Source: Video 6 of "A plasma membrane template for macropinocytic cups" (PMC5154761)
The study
The authors use 3D live imaging of Dictyostelium amoebae to ask how cells organise actin during macropinocytosis, the uptake of fluid into large vesicles, and how actin regulators and signalling molecules are arranged in the process.

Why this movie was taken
It is part of the basic description of the large F-actin structures made by growing cells. It follows a single vegetative (growing) cell of the axenic laboratory strain Ax2, with no treatment stated. The cell expresses LimE-delta-coil fused to a red fluorescent protein, a reporter for F-actin, shown in greyscale (brighter means more F-actin signal). Images come from lattice light sheet microscopy, deconvolved and shown as maximum intensity projections. The same cell is seen from three perpendicular angles: front (upper left), top (lower left) and side (lower right); these labels are printed on the first frame. The clock (min:sec) runs from 00:00 to 04:24 over 90 frames, so about 3 s apart. No scale bar is visible in the frames supplied.

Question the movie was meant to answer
What large F-actin structures does the cell make, where on the cell do they arise, and how do their shape and size change over time?

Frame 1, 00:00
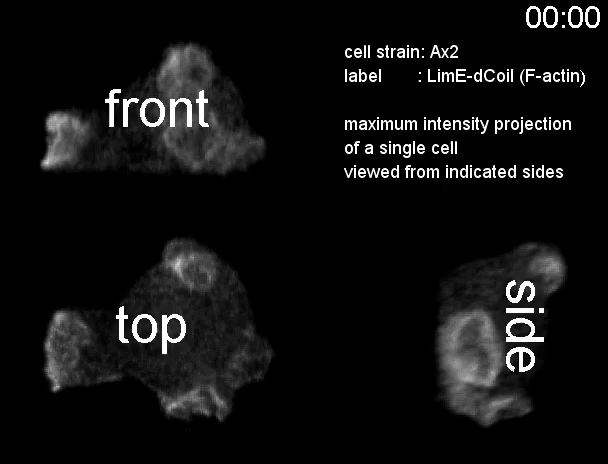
This vegetative Ax2 amoeba has several large F-actin structures on its surface at once, as expected of a cell that feeds by drinking. Axenic strains carry loss-of-function mutations in the RasGAP NF1, which enlarge their macropinosomes and let them grow on liquid medium. In other work, a plasma-membrane patch of active Ras and PIP3 marks the cup interior, while SCAR/WAVE and Arp2/3 drive actin polymerisation around its edge, raising a circular wall that can close over a gulp of fluid. Only LimE-delta-coil is imaged here, so we see filaments, not signalling, membrane or fluid.

The cell rests on a flat base, with weak signal over most of its body and F-actin concentrated in protrusions. One broad lateral extension near the substrate ends in a bright face; at the matching position in the side view is an oval ring with a dimmer centre, so it is probably a wide, open cup seen face-on. A smaller ring sits near the top of the cell, well off the substrate, and could be a young cup or one closing. Another flank carries folded, ruffle-like sheets, and a fainter protrusion lies opposite the lateral extension. The following frames must show which structures grow, close or collapse.

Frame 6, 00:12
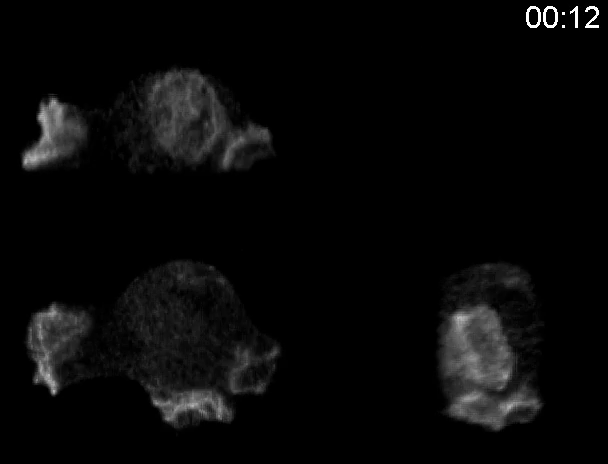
The cell is dismantling one F-actin structure while it enlarges others. The small ring high on the cell loses most of its LimE signal within about 6 s, and the bulge beneath it sinks until the surface is smoothly rounded. Local actin turnover is evidently fast: polymerisation probably stopped there while disassembly and cortical tension continued. A cup that sealed and shed its coat could look similar, and without a membrane or fluid marker the two cannot be separated.

The lateral extension persists and pushes outward. Its face is now clearly concave in profile, with a lip reaching out along the substrate and another rising above it, while the side view still shows a closed ring; this supports an open cup. On the opposite side, the faint protrusion gains bright, curved walls, probably a cup forming. The "ruffle-like sheets" now look like the edge-on walls of another large cup, since the front view shows a matching oval ring.

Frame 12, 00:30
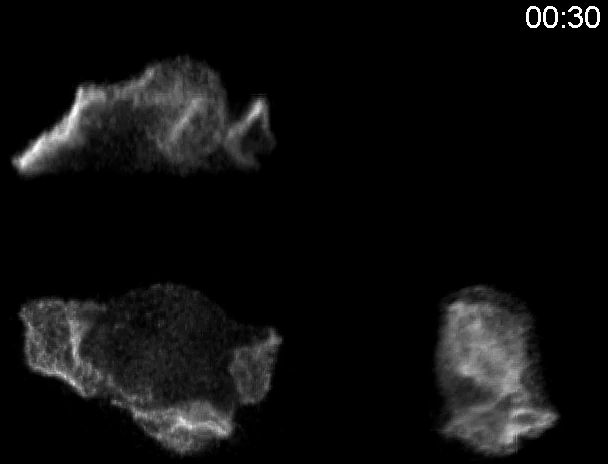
The cell is spreading its largest F-actin structure rather than closing it. From about 00:18 the lateral extension loses its concave profile, its upper edge tilts back toward the body, and by 00:30 its face is a straight slope from substrate to shoulder. The ring in the side view blurs into a broad patch, which weakens the earlier open-cup reading: this is either a cup that flattened without sealing or a broad sheet that was only briefly concave.

F-actin also extends along the flank and upper surface, filling the indentation between this extension and the front cup. Polymerisation probably spread sideways at the rim, perhaps following an expanding signalling patch. The opposite protrusion rises into thin walls around a dim interior, still consistent with a cup, and the front one grows outward with a bright oblique ridge, possibly a folding lip. Meanwhile the weakly labelled back of the cell draws in, perhaps by cortical contraction as cytoplasm moves toward the expanding side.

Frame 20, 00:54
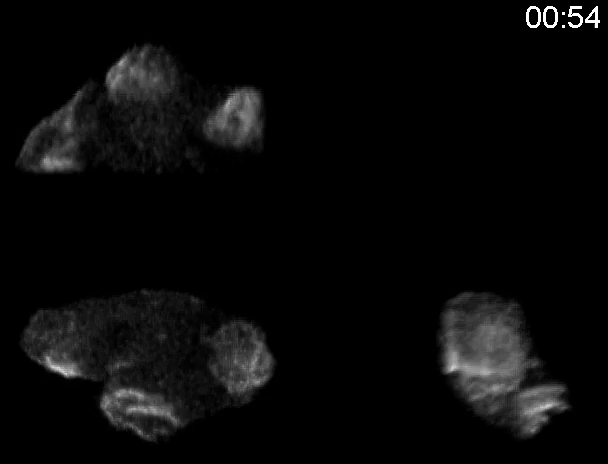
The cell now breaks its nearly continuous F-actin border into separate structures, each with its own fate. The bridge between the lateral extension and the front cup goes first, by about 00:39, so the sideways spread in the last note was short-lived. The extension keeps a bright sloping face until about 00:48, then loses most of it by 00:54. In other work an F-actin scaffold lines a cup from lip to base, and failed cups most often lose their PIP3 patch first and this actin soon after (PMC7614961), which would explain loss across the whole face. No closing rim appears, which favours abandonment over fluid capture. A bright strip remains, or is newly nucleated, at the base on the flank nearest the front cup.

The front cup loses its lower and far parts and condenses high on the cell. By 00:54 its looped wall encloses two narrow dim spaces divided by a ridge, either lips around a narrowing mouth or two lobes of one cup. The opposite cup rounds up between 00:45 and 00:54 as its dim cavity shrinks to a small dark spot and disappears. That suggests closure, although sealing cannot be shown without a membrane or fluid marker.

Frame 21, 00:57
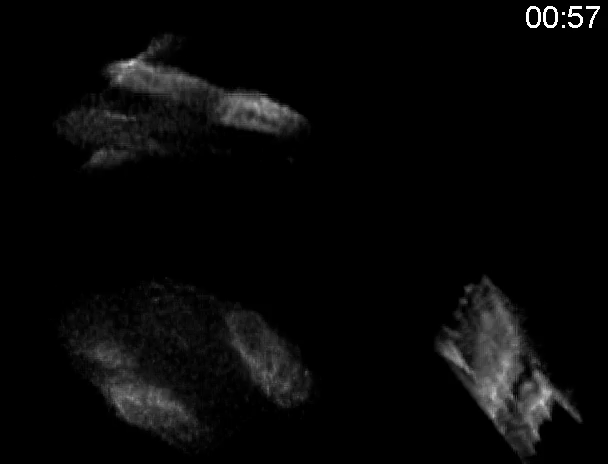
The cell most likely keeps the same three F-actin domains over these 3 s, and its apparent change of shape should not be read as behaviour. The whole body, weakly labelled regions included, is stretched along one oblique direction. The flat base is lost, and the side view becomes sharp parallel streaks with serrated edges. Actin-driven protrusion and cortical contraction reshape local patches, as earlier intervals showed, so a uniform shear of the entire cell more probably reflects movement or slice misalignment while this volume was collected.

The front cup, the opposite rounded cup and the weaker strip at the base of the abandoned extension can still be matched to their earlier positions, so none has clearly been dismantled. The dimming of the strip, the loss of the front cup's paired ridges and the disappearance of the opposite cup's dark cavity could all come from this distortion. They therefore say nothing about disassembly or sealing, and closure of either cup remains undecided until an undistorted volume follows.

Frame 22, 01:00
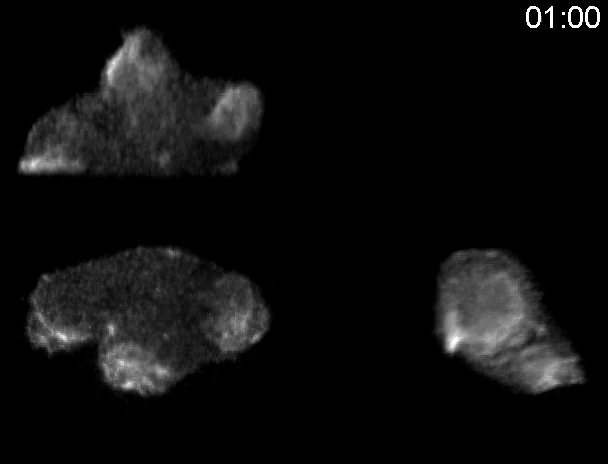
The cell is back on its flat base within one volume, too quick and complete for an amoeba to have remodelled its whole body, so the shear at 00:57 was very probably an acquisition artefact. All three F-actin domains are still present.

The abandoned extension has not gone quiet: the strip at its base is a bright band against the substrate, curving along the flank beside the front cup with a faint ragged fringe outside it. Renewed polymerisation there is probably raising a small ruffle or a new cup lip, rather than leaving a remnant.

The front cup stands as a tapered protrusion with one bright edge and mottled, fold-like ridges from above, consistent with crumpled or converging lips. The opposite cup is a smooth rounded bulge with a brighter inward-facing wall and a broad, dim-centred ring in side view. A wide open cup or an actin-coated, newly sealed vesicle could both give that outline, so the earlier suggestion of closure remains unproven.

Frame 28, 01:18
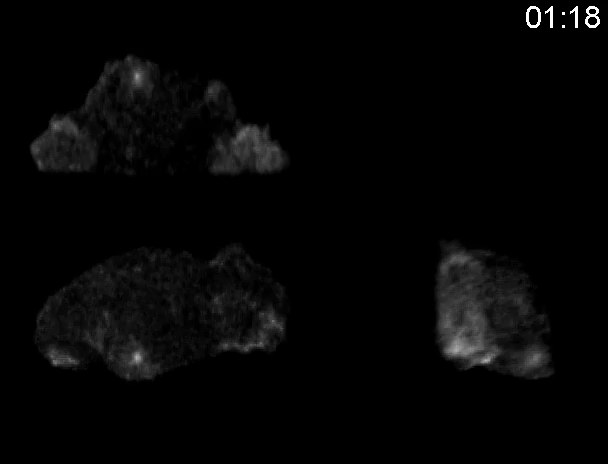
The cell is retiring its two raised F-actin structures while building new ones against the substrate. The front cup sinks and its crumpled lips resolve by 01:06 to 01:09 into a small ring, which contracts to a compact spot visible in all three views by 01:18. That sequence fits a cup mouth narrowing and closing, although an inward-collapsing, failed cup could also leave an actin knot. The opposite bulge shrinks progressively to a small knob, without showing whether it sealed.

Below that bulge, F-actin appears at the base by 01:03 and pushes outward and upward into a ragged-edged protrusion. The strip under the abandoned extension likewise grows into a rounded lobe, supporting renewed polymerisation rather than a remnant. Both are probably ruffles or early cups, perhaps using actin and Arp2/3 recycled from the fading structures. The abrupt cell-wide dimming at 01:18 is probably a display change, not depolymerisation.

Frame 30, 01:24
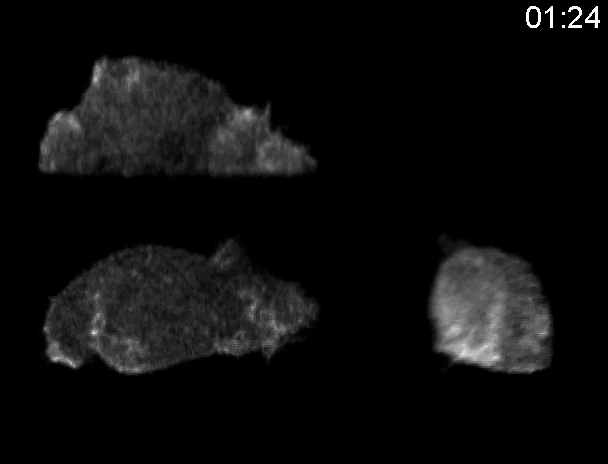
The cell is clearing F-actin from its two high structures and pushing its front along the substrate. The compact spot left by the front cup shifts slightly inward and weakens by 01:21, and by 01:24 only faint scattered patches remain. A newly internalised macropinosome shedding its coat would do this, but so would a collapsed actin knot disassembling; no vesicle outline is visible to decide. The knob left by the opposite bulge flattens into the shoulder.

Below it, the basal protrusion advances at the same quick pace in both 3 s steps, adding roughly an eighth of the cell's length in 6 s, and becomes a tapered, ragged tip with thin, filopodium-like spikes. Ridges of F-actin stay behind at its base, so assembly has probably moved outward with the new edge; it looks more like a ruffle or pseudopod than a cup. The lobe at the other end draws in slightly, and F-actin gathers along the crease separating it from the body, possibly a new lip. Signal recovers across the whole cell as the spot fades, supporting a display change at 01:18.

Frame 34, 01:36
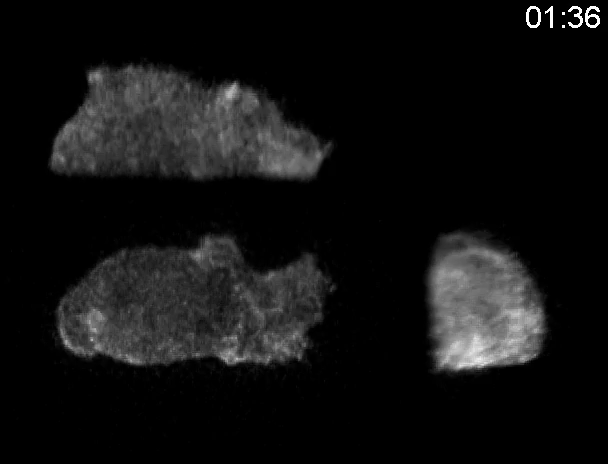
The cell is becoming more polarised, widening its front while its opposite end draws in. The basal protrusion gains a little length by 01:27, then mainly spreads sideways, and by 01:36 it is a broad, ragged fan with an upturned lip just off the substrate. Actin assembly has probably spread along the edge, as in a ruffle; a lifting lip could also begin a cup, but no closed wall is visible. Behind it, F-actin climbs and condenses into a bright peak where the fan joins the body.

The far lobe retracts steadily and its notch smooths out, probably through cortical contraction. F-actin bordering it condenses into a small ring-like patch by 01:33. The front view places bright signal at the matching position high on the shoulder, so the earlier "crease" may actually have been this upper edge; whether it is a closing mouth or a collapsing ridge is unclear.

A faint flank projection meanwhile rounds into a knob with a brighter border, possibly a small new cup.

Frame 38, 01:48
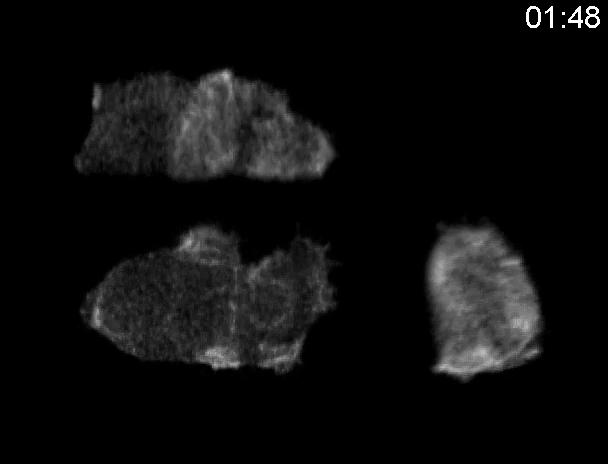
The cell shortens and broadens, pulling its rear in while actin assembly builds up on its flanks and upper surface. The rear lobe retracts several times farther than the front fan advances, probably by myosin II-driven cortical contraction, although myosin is not imaged. The ring-like patch on the rear shoulder narrows from 01:42 into a thin, bright strip, edge-on in both front and top views. This favours a flattening ridge over a closing mouth, without excluding a small cup.

The flank knob grows outward, and from 01:39 the front view shows a matching F-actin band running from substrate to cell top. By 01:48 the band has brighter borders meeting above, so it may be a tall wall or cup seen face-on, although structures at different depths overlap there. The bright peak above it belongs elsewhere: matching its height in the side view places it on the upper surface between the flanks, where a thin F-actin line crosses the cell from 01:39. Line and peak probably form a low rim behind the fan, and a faint oval appears ahead of them.

The fan's low lip becomes a taller, blunt face. Filopodium-like spikes appear along its edge, and paired ridges fold at its other flank, still without a clearly closed wall.

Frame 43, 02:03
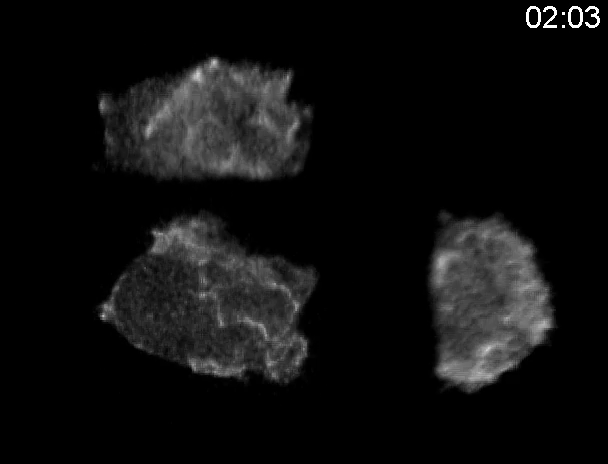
The cell is converting the fan's upper surface into what is probably a large, shallow cup, so my reading of the fan as mainly ruffle now looks too narrow. A faint oval F-actin outline behind its edge sharpens into a loop by 01:54, then opens and lengthens rearward. By 02:03 its border is a thin, wavy line crossing the cell's upper surface toward the flank band. The steep front wall seen in profile suggests a raised rim. Polymerisation probably follows the edge of an expanding Ras/PIP3 patch, though neither is imaged.

The flank structure also spreads. A small ring in it at 01:54 is still present at 01:57, when the side view shows a sharply dark centre at the matching place, and it is gone by 02:00. A mouth closing within seconds or a brief fold could both do this, and nothing shows sealing. F-actin then fills the notch toward the fan, while a bright lip slopes rearward from the peak. The two may be merging into one territory.

The paired ridges on the opposite flank become a small, irregular loop, possibly another cup. The low front tip and rear both draw in, and the rear strip shrinks to a tuft.

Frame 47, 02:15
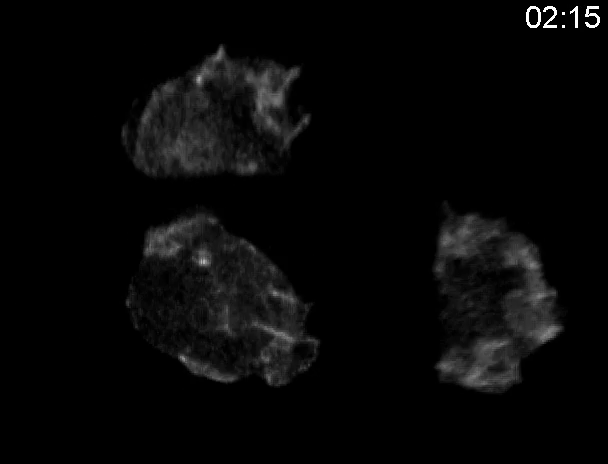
The cell is turning its front into a deeper cup while the broad outline on its upper surface breaks up. In profile, the front face becomes steadily more concave: F-actin lips project above and below, and a bright wall lines the hollow by 02:15. Continued polymerisation at the lips probably builds it. From above, the rear of the wavy outline fades while segments nearer the front straighten, so the large shallow cup either shrank forward or was only briefly continuous. The neighbouring small loop keeps a dark, apparently open centre.

The flank territory does not stay merged with the fan, as I suggested; the F-actin line linking them at 02:06 to 02:09 fades. Beside it, a small ring appears by 02:12 and condenses to a bright spot high on the cell by 02:15, either a closing mouth or a collapsing fold.

The rear loses its tuft, rounds and contracts. Cell-wide dimming at 02:15 is probably another display change.

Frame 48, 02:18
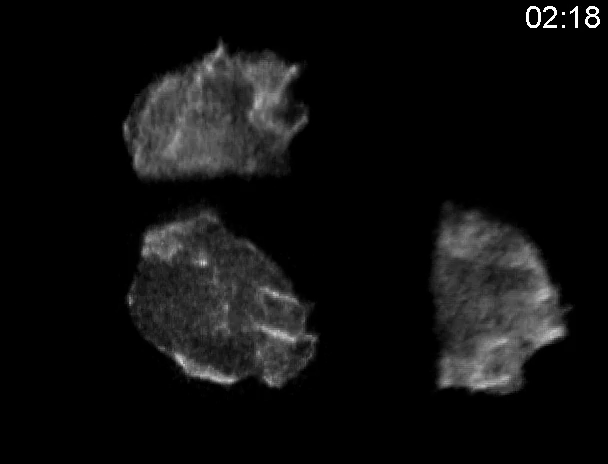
The cell is deepening its front cup while the high flank spot loses F-actin, so assembly and disassembly continue side by side. In profile, the front hollow is rounder and better outlined by F-actin, and its lower lip curls slightly upward. From above, two strong ridges flank a dim space there, with faint signal between their inner ends. They are probably side walls of the same cup, whose mouth still looks open.

The flank spot is now weaker than these ridges, while signal recovers across the rest of the cell. This again supports a display change, with no burst of polymerisation. No vesicle outline shows whether the spot was a sealed cup.

F-actin thickens along the opposite flank, behind the small loop, into one of the brightest edges. It is probably a young ruffle or cup lip.

The tall peak still lines up in all three views with the remaining outline on the upper surface, so it is probably a remnant of that cup's rear rim.

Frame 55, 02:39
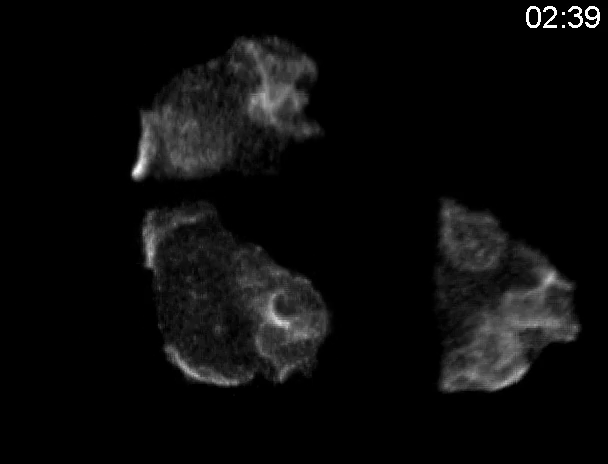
The cell is reshaping its front cup and building a new F-actin patch at its rear. The inner ends of the cup's two side ridges join by 02:21 to 02:24, and by 02:27 they have drawn into a small, dark-centred ring that lasts until 02:33. It then opens, and by 02:39 is a thick crescent with a gap, while profile lips still enclose a hollow. Walls converged and parted again, as in a transient pocket or an abortive closure. The neighbouring loop shares the bright wall beside this ring, and at 02:30 to 02:36 the side view shows it as a dim-centred oval, probably a second cup facing the flank.

The rear margin draws in, probably by cortical contraction, while the tall peak subsides and the highest point shifts over the front. The old flank territory condenses into a thin wall at the rear corner, brightening most at the substrate. Face-on in the side view it is a small ring at 02:27 that widens and dims by 02:39, probably a young shallow cup or a flattened ruffle.

The opposite flank's bright edge persists as a curved rim. It matches a broad patch in the front view, suggesting a sheet rising from the substrate rather than a simple lip.

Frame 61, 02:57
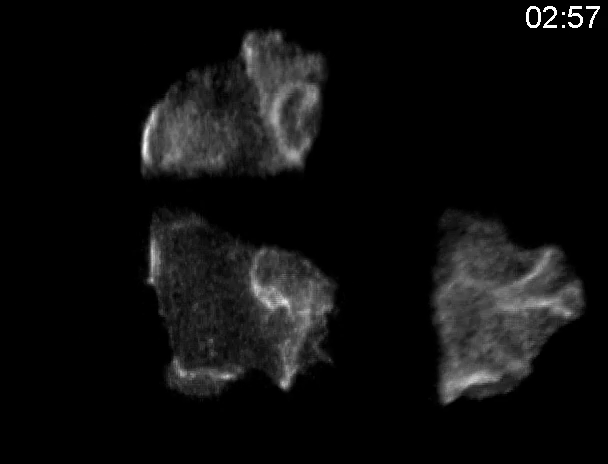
The cell is remodelling its front cup without closing it. The profile hollow goes by 02:48 as its lower lip sinks toward the substrate. Meanwhile the thick crescent unrolls instead of sealing, becoming an S-shaped wall by 02:51 and part of a wider loop by 02:57, so the "pocket" was probably a transient fold. In side view its walls form a V reaching the cell's top, which suggests a tall cup open upward. A dim-centred F-actin oval sharpens lower at the front. It lies where the neighbouring loop was, so it is probably that second cup seen face-on, although the walls may overlap in projection.

The rear structure's faint ring fades by about 02:48, and its wall lifts from the substrate and flattens against the body. This favours a collapsing ruffle over a young cup.

On the other flank, the curved rim straightens while a weakly labelled lobe appears outside it from about 02:51 and widens a little in each volume. This could be a bleb leaving old cortex behind, or a thin ruffle or cup wall; without a membrane marker it is unresolved.

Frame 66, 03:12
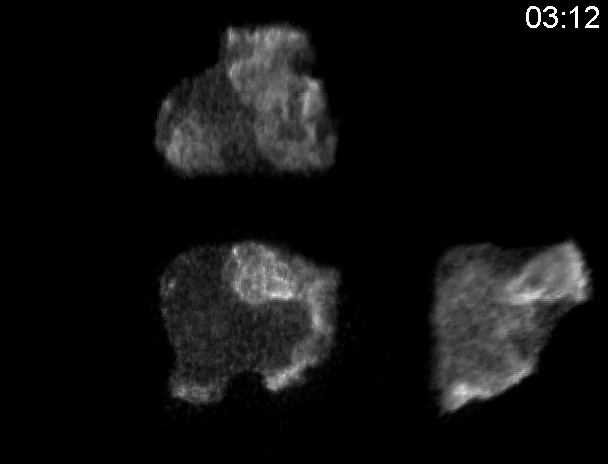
The cell is folding the walls of its tall front cup together while abandoning the rear structure. From above, the cup's F-actin border completes a loop by about 03:03. Internal ridges appear by 03:06, and the space is a dense, brighter mesh by 03:12. In side view, the arms of the V join at their outer ends and the gap fills. Lips converging over fluid or walls crumpling inward could both do this. In other cells F-actin may intensify about 20 s before closure (PMC7614961), which the brightening would fit, but no sealed vesicle is distinguishable.

The lower oval widens toward the substrate and loses its inner border. Its outer wall stays sharp until 03:09, then breaks up as weakly labelled cell front advances beyond it. The wall spikes disappear and F-actin broadens along the front margin, more like a ruffle than a closing cup.

The rear wall holds until 03:03, then mostly disappears within 3 to 6 s, probably as polymerisation stops.

On the flank, the lobe gains a faint F-actin border and widens until 03:09, about 20 s in all, while the old rim beneath it fades. Blebs in confined Dictyostelium appear in under a second and lose their actin scar within a few seconds (PMC5051935), so this slow growth favours a thin ruffle or cup wall over a single bleb.

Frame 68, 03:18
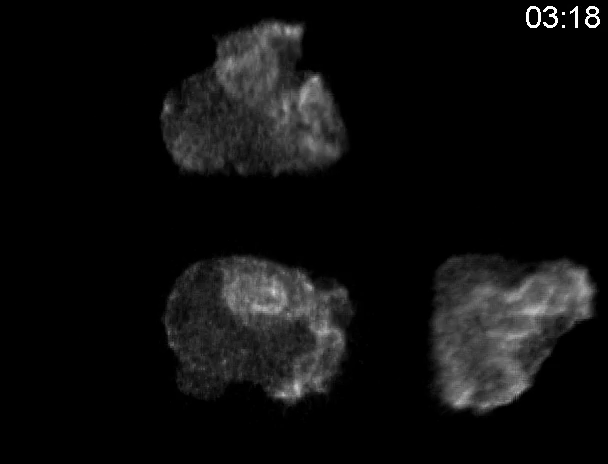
The cell is opening what is probably a new cup at its front while the tall cup's walls draw inward. From above, the front F-actin band splits by 03:15 into inner and outer walls, and by 03:18 these bound dim-centred loops along a scalloped margin. The loop nearest the lobed flank matches a triangular outline in front view and an oval in side view, so my "more like a ruffle" reading now looks too simple. Cell front advancing past its old actin cortex could also leave two layers.

In the tall cup, the sharp outer border fades while F-actin inside stays strong and gathers around a smaller, incomplete inner ring with a dim centre. Lips may be narrowing the mouth, or collapsed walls may be bunching up; the protrusion still stands tall, and no sealed vesicle is distinguishable.

The flank lobe loses its F-actin border over these 6 s and shrinks by about half, as an abandoned ruffle, or less probably a retracting bleb, would.

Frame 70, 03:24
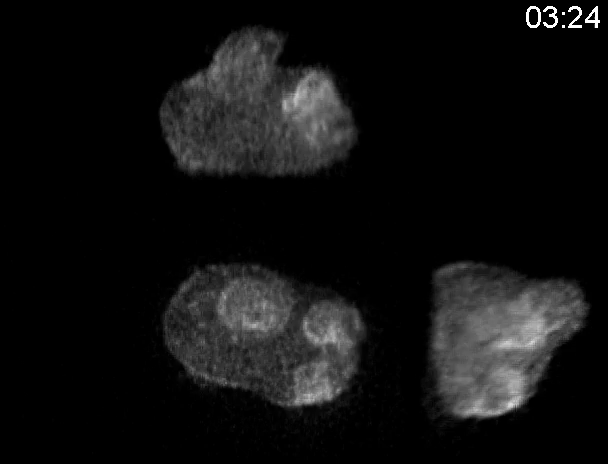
The cell is losing the F-actin of its tall cup while concentrating F-actin in two separate front structures. The cup's ridged upper edge has been weakening and is gone by 03:24, leaving a slightly lower, smoother knob. From above, the inner ring merges into a rounded disc that fades to about half its earlier strength. Lips that met and are now shedding actin would look like this, and so would a collapsed cup. No dark vesicle appears, but in this study's own example of cup closure (Video 5, same reporter) none shows in projection either: the lips meet in a dense disc that fades over about 15 s. Its absence here therefore does not count against fluid capture.

At the front, a weak lobe beside the tall cup gains an F-actin border by 03:21 and becomes a small ring by 03:24. The ring now seems to lie inside the margin, but the front view places bright signal high on the shoulder, so it may be an upward-facing cup rather than an internalised vesicle. The neighbouring loop shrinks to a compact patch, either narrowing or folding. The wall joining the two at 03:21 weakens, so one band may have divided into two.

The flank lobe has nearly gone, leaving smooth, thinly labelled cortex, as when a protrusion is resorbed.

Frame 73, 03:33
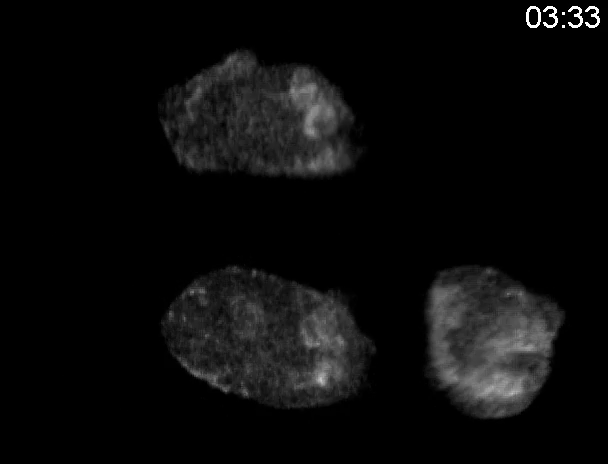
The cell is resorbing its tall protrusion and starting a new F-actin zone against the substrate. The knob sinks in every volume, and its disc seen from above shrinks by 03:30 to 03:33 to a faint, partly dim-centred ring and nearly vanishes. Most of its F-actin has gone about 12 s after the fading began. Newly sealed macropinosomes keep their actin coat for only some seconds (PMC7616836), so closure with coat loss fits this pace as well as collapse under cortical tension does; nothing imaged separates them.

At the front, both upper structures lose signal but become more compact. In front view, the single bright mass resolves by 03:33 into two small stacked loops, the lower one dark-centred and C-shaped, while one patch condenses to a spot from above. These could be narrowing cups or recently sealed macropinosomes still carrying actin; the gap in the C and the overlap in projection leave this open.

From 03:30, F-actin collects along the basal front margin, seen as a band on the substrate side in side view, and a small pointed, ragged edge pushes out. This is probably a new ruffle or pseudopod, perhaps using actin released above. The flank's concavity meanwhile fills, leaving a smoother, oval cell.

